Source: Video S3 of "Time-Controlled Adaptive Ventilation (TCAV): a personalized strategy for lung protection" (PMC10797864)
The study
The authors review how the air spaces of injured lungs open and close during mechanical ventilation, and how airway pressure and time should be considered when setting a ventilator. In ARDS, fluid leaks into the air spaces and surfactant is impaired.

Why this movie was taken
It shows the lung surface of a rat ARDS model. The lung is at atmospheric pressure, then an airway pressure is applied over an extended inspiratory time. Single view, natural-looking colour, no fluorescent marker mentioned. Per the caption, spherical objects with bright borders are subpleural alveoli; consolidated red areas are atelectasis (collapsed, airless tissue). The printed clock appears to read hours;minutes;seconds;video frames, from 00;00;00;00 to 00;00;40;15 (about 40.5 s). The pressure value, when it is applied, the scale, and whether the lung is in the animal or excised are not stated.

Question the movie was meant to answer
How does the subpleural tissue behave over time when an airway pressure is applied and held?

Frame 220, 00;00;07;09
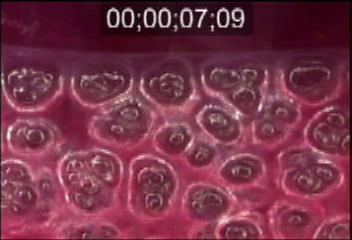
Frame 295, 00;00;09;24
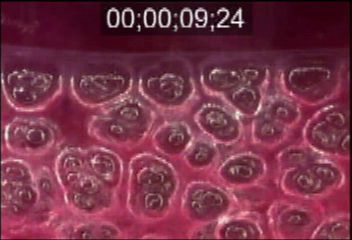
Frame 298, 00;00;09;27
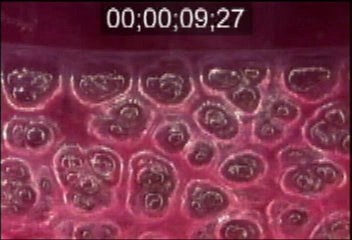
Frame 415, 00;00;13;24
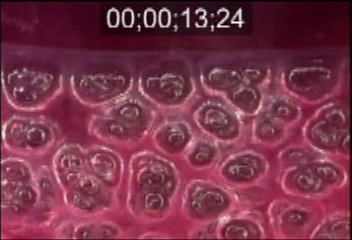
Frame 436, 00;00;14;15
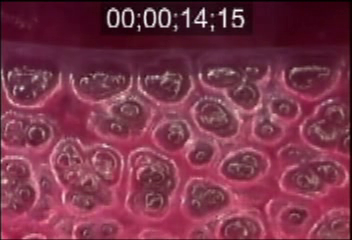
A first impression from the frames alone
Finger-like recruitment that ratchets with 2 s pulses, then jumps open. Seen in frames: the upper lobe lengthens stepwise into airless tissue, falls partly back after each pulse and keeps a gain. Between about 27;24 and 28;27 it lengthens and widens abruptly, and it keeps that volume to the end. The pulse at the jump looks no larger than others. Inference: a gas front is worked past viscous plugs or adherent walls by small repeated loads, and yields when it passes a narrow point. This is a fatigue-like form of delayed recruitment, distinct from a simple fixed delay at constant pressure. The advance is directional, while most neighbours keep their outlines.

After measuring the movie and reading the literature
Collapsed lung reopens in pulse-locked steps, then snaps
In one injured rat lung described as opening over time under an applied pressure, a finger of air advances into collapsed tissue almost only during brief pulses two seconds apart, keeps part of each gain, and then snaps open during a pulse of ordinary size.

What cannot be tested comes first. There is no pressure record and no hold without pulses, so the cause of the pulses and the mechanism of opening are inferred. The claim covers one lobe in one movie.

On the surface of an injured rat lung, an air-filled lobe sends a finger into dark, airless tissue. The field is moved by 17 pulses, 2.0 s apart. With 13 of 13 pulses from 4 to 28 s the finger sprang forward and kept a gain; between them it stood still (60.4 px against 0.6 px). In 12 of 12 earlier pulses it fell partly back. At 27.8-28.4 s it ran 17 px, widened, and kept the volume.

Was that pulse larger? Measured away from the lobe, neighbour movement ranked 8 of 11, and the baseline made no special step. Brightness ranked first, but by 0.01 units. So the first reader's statement holds, with that reservation. The advance does not simply accelerate: gains shrank from 4 to 12 s, then grew from 16 s onward. Nor did gain follow pulse size. Other margins also stepped on the pulses, while two control rims barely moved. Video compression refreshes every 0.4 s and cannot produce the still phases.

The simplest explanation (inference) is a threshold. Crests exceed the local opening pressure; the level between is too low to open yet high enough to prevent closing. That rule is published as a model, and modelled air fingers halt below a yield pressure and then avalanche. Fatigue, the first reader's idea, needs the cycling itself to weaken the tissue; time spent at crests predicts the same record, so it is unproven. A slow rise of mean pressure may contribute. Plugs, adherent walls and a narrow neck cannot be told apart.

The companion excised lung carries a rhythm of about 1.84 s, and more collapsed area was lost in the pulse half of 9 of 13 cycles. This is weak support only. It suggests a machine source, because an excised lung does not breathe.

The source paper cites both movies for gradual opening and speaks of ratcheting over hours to days. None of its figures plots this experiment. A related review describes such recruitment at constant pressure. The original 2009 paper could not be opened and may describe the pulses. What remains is a visible case of a known rule and a caution: this footage should not be read as opening at a steady load until its pressure record is seen. The deciding test is a recorded hold with and without pulses, matched for mean and peak.

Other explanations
1. Fatigue-like weakening needing repeated cycles (first reader): about 12%. For: larger gains with pulse number from 16 s. Against: gains shrank from 4 to 12 s; time at crest predicts the same. Untested.
2. Slowly rising mean pressure, recoil or neighbour pull reaching a fixed opening pressure at 28 s: about 13%, may combine with the main reading. For: upward baseline drift. Against: no special baseline step at the jump (ranks 6 and 11 of 11).
3. Smooth creep at constant load: about 3% for this lobe. Against: 60.4 v 0.6 px.
4. Focus, drift or compression artefact: under 2%. Against: still control rims, codec refresh every 0.4 s. Focus or view shifts at 14 s and after 37.8 s are real but not at the jump.
5. Viscous plug v adherent walls v narrow neck: cannot tell.

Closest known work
Nearest opened: PMC7662071, Bates-Irvin rule. Same: movement to opening when P > Po, none between Pc and Po. Differs: hidden model variable, no image. What is left as new is only a visible example, in one lobe, inside footage presented as time-dependent opening.
PMC6944723 (opened): reports the Albert 40 s recruitment 'while the pressure remains constant'; no pulses mentioned in passages read.
PMC4614491 (opened): model air finger halting below yield, then avalanching.
PMC7105828 (opened): recruitment over 40 s at static pressure.
PMC4069582 (opened): plateau growth of healthy rat alveoli.
PMC4676770 (search result only): tidal recruitment on ultrasound.
PMC2660249 (Albert 2009, movie origin): tried, not available; it may disclose the pulses.

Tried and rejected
Early trackers lost the rim at 22-24 s and after 29 s; totals discarded. S4 peaks picked from total change were circular; 2.0 s folding of S4 showed nothing clear. S4 window test: 893 of 998 px red loss in windows covering 54% of time, shifted windows 214-874 px; equal half-cycles then gave only 9 of 13. Shifting the tip window mixes in elastic rise and fall (the 0.95 s window gives 63 px aligned, but up to 98 and down to -33 shifted), so that test does not separate lasting gain; the pre/post levels of a check do. Whole-field brightness as a pulse measure included the lobe, so it was repeated without it.

